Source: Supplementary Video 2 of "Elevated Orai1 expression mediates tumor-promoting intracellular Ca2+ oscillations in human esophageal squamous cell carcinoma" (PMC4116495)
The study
The authors examine store-operated calcium entry, through the plasma membrane channel Orai1 and the ER calcium sensor STIM1, in human esophageal squamous cell carcinoma, using patient tissue, cultured cell lines and mouse xenografts.

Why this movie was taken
It belongs to a set of live recordings of intracellular calcium in cultured cells. Most likely these are untreated KYSE-150 cells (human esophageal squamous carcinoma line); the other videos show HET-1A (non-tumorigenic human esophageal epithelial line) and KYSE-150 with the channel blocker skf-96365 (20 µM). Cells were loaded with the calcium dye Fluo-4 AM (3 µM; brighter when calcium rises) and filmed in culture medium without phenol red at 37 °C and 5% CO2, with a 20x objective (NA 0.75). Single panel in false colour, apparently dark blue for low signal through cyan and green to yellow for high; no colour key is given. 64 frames; cells were scored within 10 min of recording, but this file's frame interval and duration are not stated. No scale bar or clock is visible.

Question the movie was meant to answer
How does intracellular calcium behave over time in individual cells under these culture conditions?

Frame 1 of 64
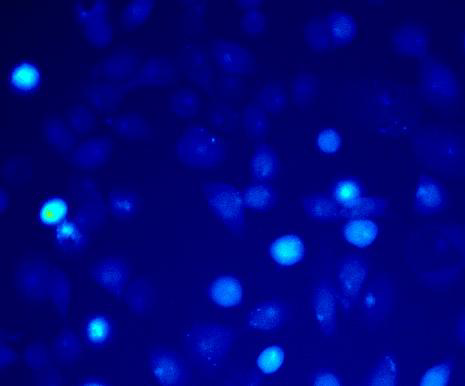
These are probably KYSE-150 esophageal carcinoma cells, a sparse to loosely clustered culture in which each cell holds its cytosolic calcium far below that of the medium. In cells generally, growth-factor or GPCR signalling makes IP3, which opens ER channels and releases stored calcium. STIM1 senses the falling ER store and opens Orai1, calcium enters across the plasma membrane, and SERCA and plasma-membrane pumps clear the cytosol and refill the store. Repeated rounds of this can produce oscillations, with Orai1 entry keeping the store from running down. With probably no drug added, the recording asks whether these cells signal spontaneously.

At this moment most spread, polygonal or spindle-shaped cells give weak Fluo-4 signal, consistent with resting calcium. A few do not: a spread cell at the lower right edge is bright and may be mid-spike. The strongest signal comes from scattered compact, round cells. They may have raised calcium, but Fluo-4 is not ratiometric, so a thick rounded cell or one that took up more dye also looks bright; they could be mitotic, loosely attached or dying. Small bright specks in some spread cells probably mark dye trapped in organelles. One frame cannot separate these from signalling; only rises and falls within the same cell will.

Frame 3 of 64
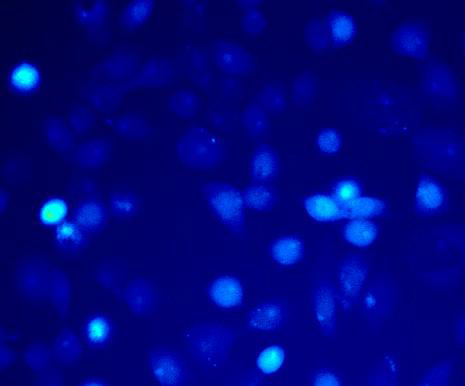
The cells are signalling on their own and out of step, some releasing or admitting calcium while others clear it. The clearest rise is in two touching spread cells beside a bright round one: the first is already climbing one frame before both turn strongly Fluo-4 bright, while the round neighbour barely changes. Gap-junction passage of IP3 or calcium, or a locally released signal such as ATP, could link the pair, but one shared rise may be coincidence. A dim cell beside the brightest round cell also rises, as do a few elsewhere.

Meanwhile the bright spread cell at the lower right edge and a weaker one on the left lose most of their signal within one frame, probably as SERCA and plasma-membrane pumps clear a spike that was already under way at the start. One large round cell also dims, so part of its brightness was calcium; several others hold steady, as thickness or dye load would predict. The rises alone cannot separate ER release from Orai1 entry.

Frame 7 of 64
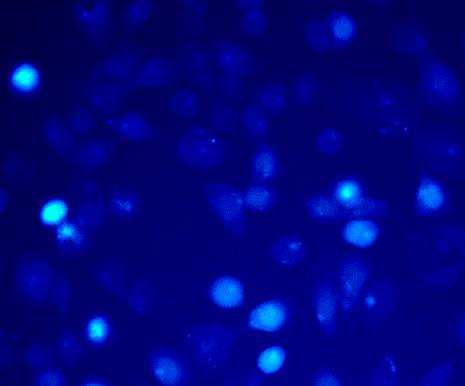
The touching pair completes a calcium transient: the first cell peaks one frame before its partner, then both fall over about three frames to weak Fluo-4 signal as pumps probably outpace release and entry. The staggered peaks fit a signal passing from one to the other, though the round cell against them stays steady and one event could still be chance. The cell below brightens slightly only as the pair goes quiet.

Kinetics differ between cells. A central round cell loses most of its signal in one frame, leaving small bright spots that do not follow its cytosolic calcium, supporting dye held in organelles. A lower-left cell spikes and largely recovers within two or three frames, whereas one at lower centre climbs steadily and is still high. That slow climb could reflect sustained entry, perhaps through Orai1, or gradual ER release. Several others rise or fall independently, so each cell seems to set its own timing; no cell has yet shown repeated spikes.

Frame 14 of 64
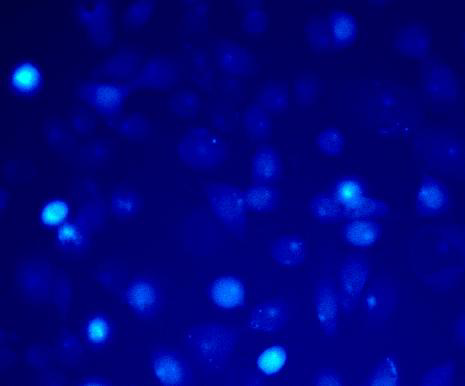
Asynchronous spiking continues, and clearing the cytosol can be quicker than filling it. The lower-centre cell that climbed slowly loses most of its signal within two frames and stays low, leaving only specks of probably trapped dye. Release or entry has apparently shut off while SERCA and plasma-membrane pumps keep working. By contrast, the oval cell below the touching pair declines gradually over the whole interval, so its pumps may be working against residual entry.

Two lower-left neighbours are now repeating. One, already high at frame 1, spikes at 11; the other, which fired at 4, fires again at 14. Both repeat after about 10 frames, with the same order and a delay of about three frames in both rounds. A slow relay, such as diffusing ATP or IP3, would do this, but so would two independent oscillators with nearly equal periods. A central cell spikes at 11 without its triangular neighbour responding, so contact alone does not spread the signal. A cell at the lower right edge fires briefly at 13, and one member of the earlier pair brightens slightly at 14. Several round cells remain bright, as thickness or dye load, or sustained calcium, would allow, but the brightest left-hand one is fading slowly.

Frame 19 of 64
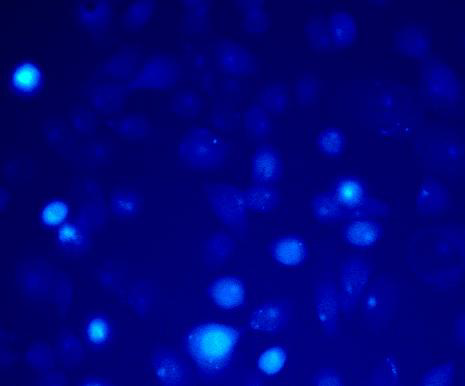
A third kind of repeating cell joins the two lower-left oscillators. The elongated member of the earlier touching pair brightens strongly from frame 15, peaks at 16 and is back near baseline by 18, its second transient about a dozen frames after the first. Its spread partner stays dim, which weakens the case for obligatory coupling between them. The central round cell that had emptied to bright spots also refills with Fluo-4 signal at 19. Repetition requires ER stores to refill between spikes; Orai1 entry could supply that calcium, but dye in the cytosol cannot show it.

A large spread cell at lower centre brightens gradually through 17 and 18, then jumps at 19. A slow ramp before a steep upstroke fits calcium-induced release through IP3 receptors, once a threshold is crossed, though abrupt entry could look similar. Meanwhile an upper-left cell spikes at 15 to 16 and a cell at the lower right edge at 17 to 18, too far apart for local passage of IP3 or calcium. A faint, diffuse cell comes into view to the left of the spotted round cell, through a calcium rise, movement or a change of focus.

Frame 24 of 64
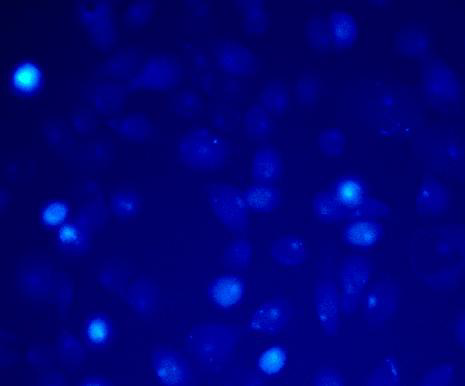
Two cells end large calcium transients almost together. The large spread cell at lower centre stays Fluo-4 bright through frame 20, falls sharply at 21 and is near its weak resting signal by 22. Release or entry has evidently fallen below pump capacity, probably as IP3 receptors close while SERCA and plasma-membrane pumps keep working. Its plateau was brief, so Orai1 entry, if active, did not hold the cytosol high.

The central round cell brightens further at 20, then empties by 22 to the same bright spots. This is its second high-calcium episode, making it another repeating cell, and it keeps its round outline while dim, so rounding alone does not explain its brightness. The round cell lying between these two stays steady, so their similar timing is probably coincidence rather than a spreading wave.

The spread member of the touching pair gives a small rise of its own, peaking at 22 while its elongated partner rests, so it can fire alone. Elsewhere, the lower-left oscillator spikes again at 22, about 11 frames after its last, an upper-right cell peaks at 22 and then stays moderately elevated, and a small round cell right of centre declines.

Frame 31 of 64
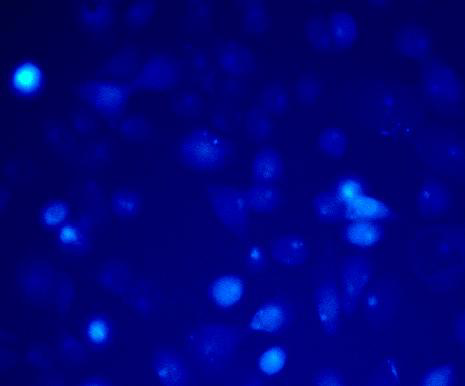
The elongated member of the early touching pair enters a third calcium transient, so it now behaves as an oscillator with intervals of roughly 12 to 15 frames. Its Fluo-4 signal starts up by frame 29, rises steeply at 30 and is higher still at 31. Its spread partner again stays dim, making the early shared rise look more like chance. The intervals are probably set partly by ER refilling and IP3-receptor recovery; Orai1 entry could supply the refill.

The speckled lower-centre cell, the earlier slow climber, rises over several frames again and is bright by 31. A lower-left cell spikes at 25 and is quiet by 27, 11 frames after its last, while an upper-left cell rises at 30 to 31 without its spread neighbour following.

The faint central cell moves toward the spotted cell, and a compact bright core appears within its dim halo. Contraction, early death or movement into the focal plane would concentrate its dye, so a calcium rise cannot be assumed. The brightest left-hand round cell has lost well over half its excess signal without any spike or recovery, as slow dye leakage or a slow calcium fall would produce, faster than bleaching dims its neighbours.

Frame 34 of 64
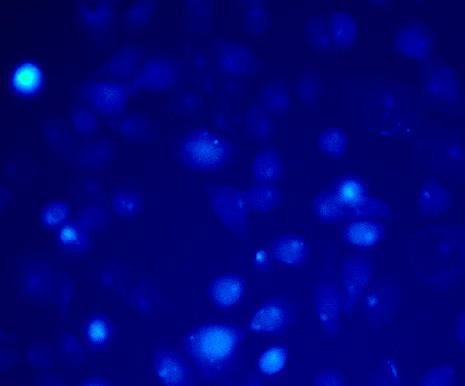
The large spread cell at lower centre fires its second transient 15 frames after the first, repeating its earlier kinetics: Fluo-4 signal creeps up by frame 33, then jumps at 34. That repeated ramp and upstroke fits slow ER refilling and rising IP3-receptor sensitivity up to a release threshold, with Orai1 entry a possible source of the refill.

The central round cell with bright spots also begins brightening at 34, as it did at 19. Yet the upper-left cell and the cell at the lower right edge, almost at opposite corners of the field, are both high at 32 to 33 and both drop at 34, having fired within two frames of each other last time too. Local passage of a signal can hardly link those two, so similar periods, or a field-wide influence, can produce such matches. The round cell between the central pair shows no rise.

The elongated pair member falls from 32 and is nearly at rest by 34, its spread partner again uninvolved, and a lower-left cell spikes briefly at 32. The upper central oval cell instead climbs gradually, suggesting slow release or entry.

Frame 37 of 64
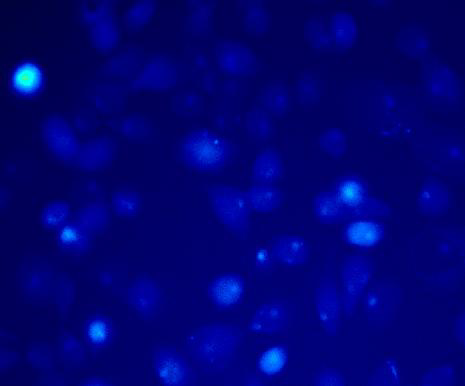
The large spread cell at lower centre and the central round cell shut off their second transients together, repeating their first round. Both reach maximal Fluo-4 signal at frame 35, are still high at 36 and are dim by 37, the round cell again reduced to its spots. Each probably stops when its IP3 receptors close or its releasable store runs low, leaving SERCA and plasma-membrane pumps to clear the cytosol. Two matched rounds are suggestive, but two cells far across the field have matched nearly as well, and the round cell between these two stays steady. Independent oscillators with similar periods therefore remain sufficient.

The speckled lower-centre cell collapses to its specks at 35 after its slow climb, so gradual filling and abrupt clearance are its repeated pattern. A cell toward lower left spikes at 36, again 11 frames after its last, and is already falling by 37, whereas an upper-left cell keeps rising through 37 with a smaller rise in its neighbour. An upper-right cell instead declines. The isolated round cell at upper left, unchanged until about frame 32, has begun to brighten slowly, by calcium gain, further rounding or early death.

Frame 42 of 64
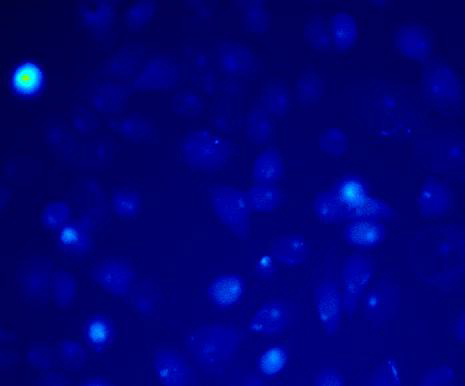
The elongated member of the early touching pair is starting a fourth calcium transient, rising at frame 42, roughly 12 frames after its last upstroke and so still on its own rhythm. Its spread partner gives a modest Fluo-4 rise at 38 to 39 and is fading by 42, about 17 frames after its small rise at 22. The partner signals too, but out of step, so any coupling is weak or intermittent.

Two upper-left neighbours rise and fall together this time: both stay high through 38, drop at 39 and are dim by 41. Shared IP3 or calcium through gap junctions could align them, as could chance.

At lower left, one cell empties by 38 and its neighbour rises at 41 and peaks at 42, 10 frames after its own last spike. Each keeps a beat of 10 to 11 frames, which explains their regular order without requiring a message between them. The upper central oval cell clears over about three frames, perhaps with pumps working against residual release or entry, while the lower-right-edge cell that fired at 13 and 28 spikes again at 40 to 41. The isolated upper-left round cell keeps brightening.

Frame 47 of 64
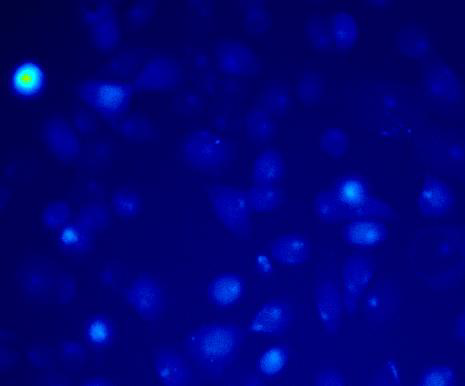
Several cells are reaching their release threshold again, and repetition is now the dominant behaviour. The large spread cell at lower centre creeps up, then brightens clearly at frame 47, with its steep upstroke not yet under way. The spotted central cell, apparently its companion, is only slightly above rest, and the round cell between them is again steady. At the same frame the upper-left cell, ramping since 44, jumps without its spread neighbour, and the distant cell at the lower right edge brightens with it for the third time. A ramp followed by a jump is expected if IP3-receptor release becomes regenerative.

The elongated pair member completes its fourth transient, high at 43 to 44 and nearly at rest by 47, so its pumps again outpace release and entry. The speckled cell begins another slow climb. Of the two upper-left neighbours that rose together last time, only one fires, at 46, so they are not tightly coupled. At lower left, one cell fades by 44 before its neighbour rises at 46.

Such repetition needs repeated store refilling, for which Orai1 entry is a plausible but untested source.

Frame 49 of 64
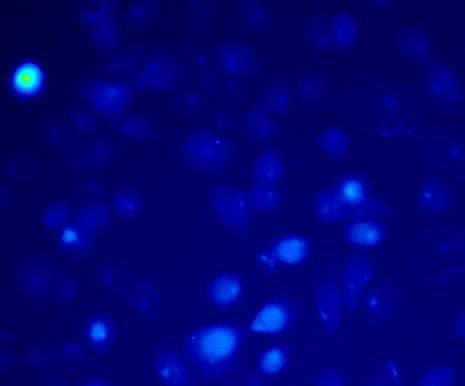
The large spread cell at lower centre and the spotted central cell fire again together. The spread cell's ramp at 47 becomes a steep Fluo-4 upstroke at 48, about 14 frames after the previous one, then eases slightly by 49; the spotted cell also fills at 48. Three matched upstrokes would suit a weak coupling that keeps them in step, but the upper-left and lower-right-edge cells, on opposite sides of the field, have also matched three times, so similar clocks are enough. The round cell between the central two again stays steady.

The speckled cell climbs through 48 to 49, keeping its own slower kinetics. Elsewhere pumps are winning: the upper-left and lower-right-edge cells both drop at 49 after a short plateau, a lower-left and a left-hand cell fade over two frames, and another right-hand cell also clears.

The compact body beside the spotted cell loosens into a dimmer, speckled shape, so its brightness was probably concentrated dye; it may be a reshaping or fragmenting cell.

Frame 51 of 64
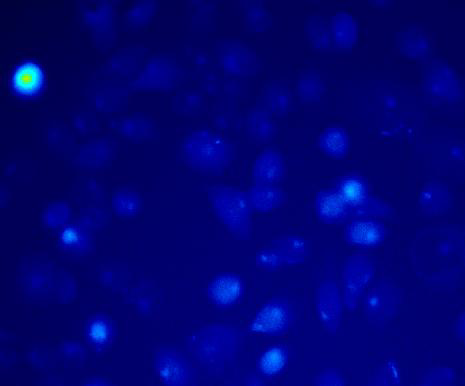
The large spread cell at lower centre and the spotted central cell end their third matched transients together. Both are Fluo-4 bright at frame 49 and near rest at 50, the central cell again showing only its spots. The collapse is as abrupt as before, so release or entry probably stops sharply while SERCA and plasma-membrane pumps clear the cytosol. The shared shutoffs follow from shared onsets if each transient lasts about as long, so they add little evidence of coupling; the round cell between them still holds steady, so its brightness may be mostly dye or thickness.

The speckled cell outlasts both: high at 50, it only starts to dim at 51 and its specks re-emerge, consistent with its separate clock.

Next to the bright round cell on the right, the touching pair's spread member rises through 50 and 51, about 12 frames after its modest rise at 38. It may be an oscillator too, out of phase with its partner. The upper-left cell finishes clearing by 50.

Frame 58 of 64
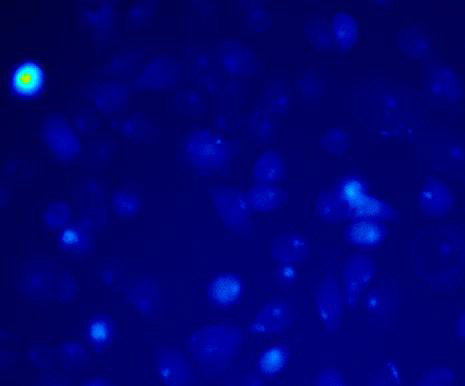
The elongated member of the early touching pair starts a fifth calcium transient at frame 58, about 16 frames after its last upstroke. Its rhythm is therefore loose, as expected if ER refilling and IP3-receptor recovery set the interval with some randomness. Its spread partner peaks at 52 and is dim by 55, about 13 frames after its previous rise. The two now look like separate oscillators roughly six frames apart, arguing against tight gap-junction coupling.

The speckled cell empties to its specks by 52, again clearing faster than it filled. A cell at the lower right edge spikes at 53 to 54, some 13 frames after its earlier one. At lower left one cell fires at 53 and its neighbour at 56 to 57. Their order has held since the start, but the delay has grown from three frames to four or five, as two free clocks of about 10.3 and 10.6 frames would make it; a slow relay is not required. The two upper-left neighbours fire separately, one at 53 and the other at 58. The large spread cell at lower centre brightens only slightly by 58.

The reshaping cell beside the spotted cell slips beneath it and contracts again into a compact bright body. Motility, blebbing, early death or a change of focus could concentrate its dye without a calcium rise.

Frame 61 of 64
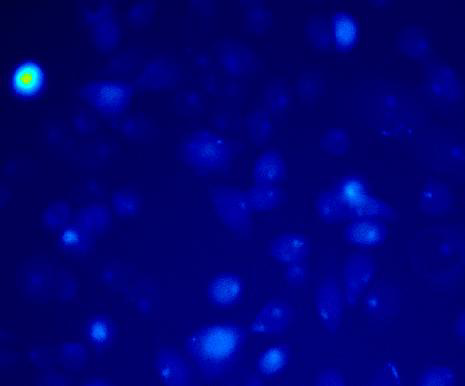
The large spread cell at lower centre fires its fourth transient: its Fluo-4 signal climbs at frame 59, peaks at 60 and eases slightly at 61. This upstroke comes about 12 frames after the last, sooner than the earlier 14 to 15, so its refilling and recovery times vary. The spotted central cell stays dim through 60 and shows only a modest rise at 61. Their close match has loosened to a lag of about two frames, which favours oscillators with similar periods, or at most weak coupling, over a shared trigger. The round cell between them is again steady.

The elongated pair member peaks at 59 and has lost most of its signal by 61, probably as pumps overtake release and entry. A left-hand oval cell empties by 60, an upper-right cell rises to a plateau, and an upper-left cell brightens at 61, about 14 frames after its last jump.

The compact body, now below the spotted cell, loosens and dims again. Its repeated brightening while it travels could reflect reversible contraction, movement through focus, a calcium change, or several of these, making death less likely.

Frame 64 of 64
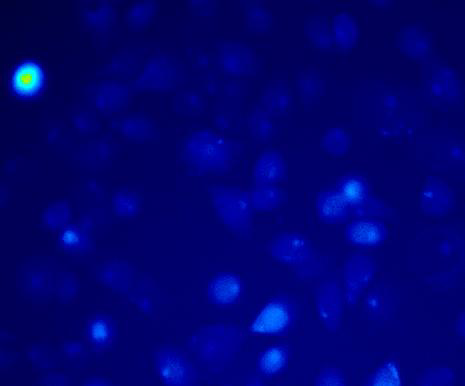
The cells are still cycling calcium spontaneously as the recording ends. The large spread cell at lower centre empties at frame 62, just as the spotted central cell makes its steep Fluo-4 upstroke; that cell stays high at 63 and returns to its spots by 64. Their rounds, once matched, are now about two frames apart, so independent oscillators with similar periods look more likely than a common trigger. The upper-left and lower-right-edge cells, far apart, still peak together at 62.

The speckled cell fires again at 63 to 64, about 16 frames after its last climb and somewhat faster. The spread member of the touching pair brightens from 62 while its partner rests, and a lower-left oscillator spikes once more at 63, its seventh high state. The upper-right and upper-left cells clear within one to three frames.

Spikes keep recurring, which implies that ER stores are refilled, but not all keep their height: those of the two lower-left neighbours have shrunk by about two-thirds, while the large spread cell's have hardly changed. Smaller releases, or brief spikes caught off their peak, may add to dye loss. Orai1 entry is a plausible source of the refill, but establishing its role requires the channel-blocker recording or calcium-free medium.

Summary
These carcinoma cells, probably untreated KYSE-150, generate repeated cytosolic calcium transients, each largely on its own clock. Fluo-4 signal rises when ER release or plasma-membrane entry exceeds clearance, and falls when SERCA and plasma-membrane pumps win. An IP3-driven cycle with Orai1 refilling the ER is the likely mechanism, but the movie shows only the cytosolic result.

Cells were already out of step by frame 3. Two lower-left neighbours were the most regular, firing every 10–11 frames. The elongated member of the touching pair rose near frames 3, 15, 30, 42 and 58; its spread partner near 3, 22, 39, 52 and 63. The large spread cell at lower centre fired near 19, 34, 48 and 59, often after a slow ramp, and usually emptied within one or two frames. The spotted central cell matched it for three rounds, then lagged, firing at 62. The speckled cell filled gradually and cleared fast. Cycling continued to frame 64, though spikes shrank in some cells beyond the general slow dimming.

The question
The movie answers it partly. Individual cells show repeated, asynchronous calcium rises: compare the dim lower-centre cell at frames 1, 37 and 64 with its high state at 19 and 49. Of 74 scored positions, about 45 showed at least one clear rise and about 33 at least two; overlaps and edge cells make these counts approximate. Well-tracked oscillators mostly repeat every 10–16 frames. Loose timing is expected where IP3-receptor opening is random (PMC2917103).

In later work, more than half of untreated KYSE-150 cells oscillated, about every 33 s, HET-1A cells were reported quiescent, and reducing Orai1-mediated entry slowed oscillations in esophageal carcinoma cells (PMC8836083). The same scoring found fewer rises per cell in the three sister recordings, but I cannot assign their cells or treatments, and frame intervals may differ. Real-time frequency is unavailable here, Fluo-4 brightness gives no absolute calcium level, and nothing separates ER release from Orai1 entry. Orai-null HEK cells fail to refill their ER quickly (PMC6153602), which supports that role but does not show it here.

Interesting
First, matched firing need not mean coupling. The large spread cell and the spotted cell fired together near 19, 34 and 48, then drifted apart; but the upper-left and lower-right-edge cells, nearly at opposite corners, matched as well in all four rounds. The lower-left neighbours keep a fixed order, yet their delay grows from three to four or five frames, as slightly different clocks would give. I favour independent oscillators, with moderate confidence. Longer recordings and gap-junction or purinergic blockers would test this.

Second, round cells diverge. The isolated upper-left one is flat until about frame 32, brightens to about 55, then levels off. The brightest left-hand one fades smoothly to its neighbours' level by about 45. The first may be gaining calcium, rounding or beginning to die; the second may be leaking dye or slowly losing calcium. A ratiometric dye with viability and mitotic markers would distinguish them.

Third, a faint cell appears near frame 15, becomes a compact body beside the spotted cell, passes beneath or around it, and is a dim, diffuse patch on its far side by 64. It travels about three cell diameters. It may be crawling and contracting, or drifting through focus; confidence in the movement is good, in its cause low. A membrane label with confocal stacks would show this.

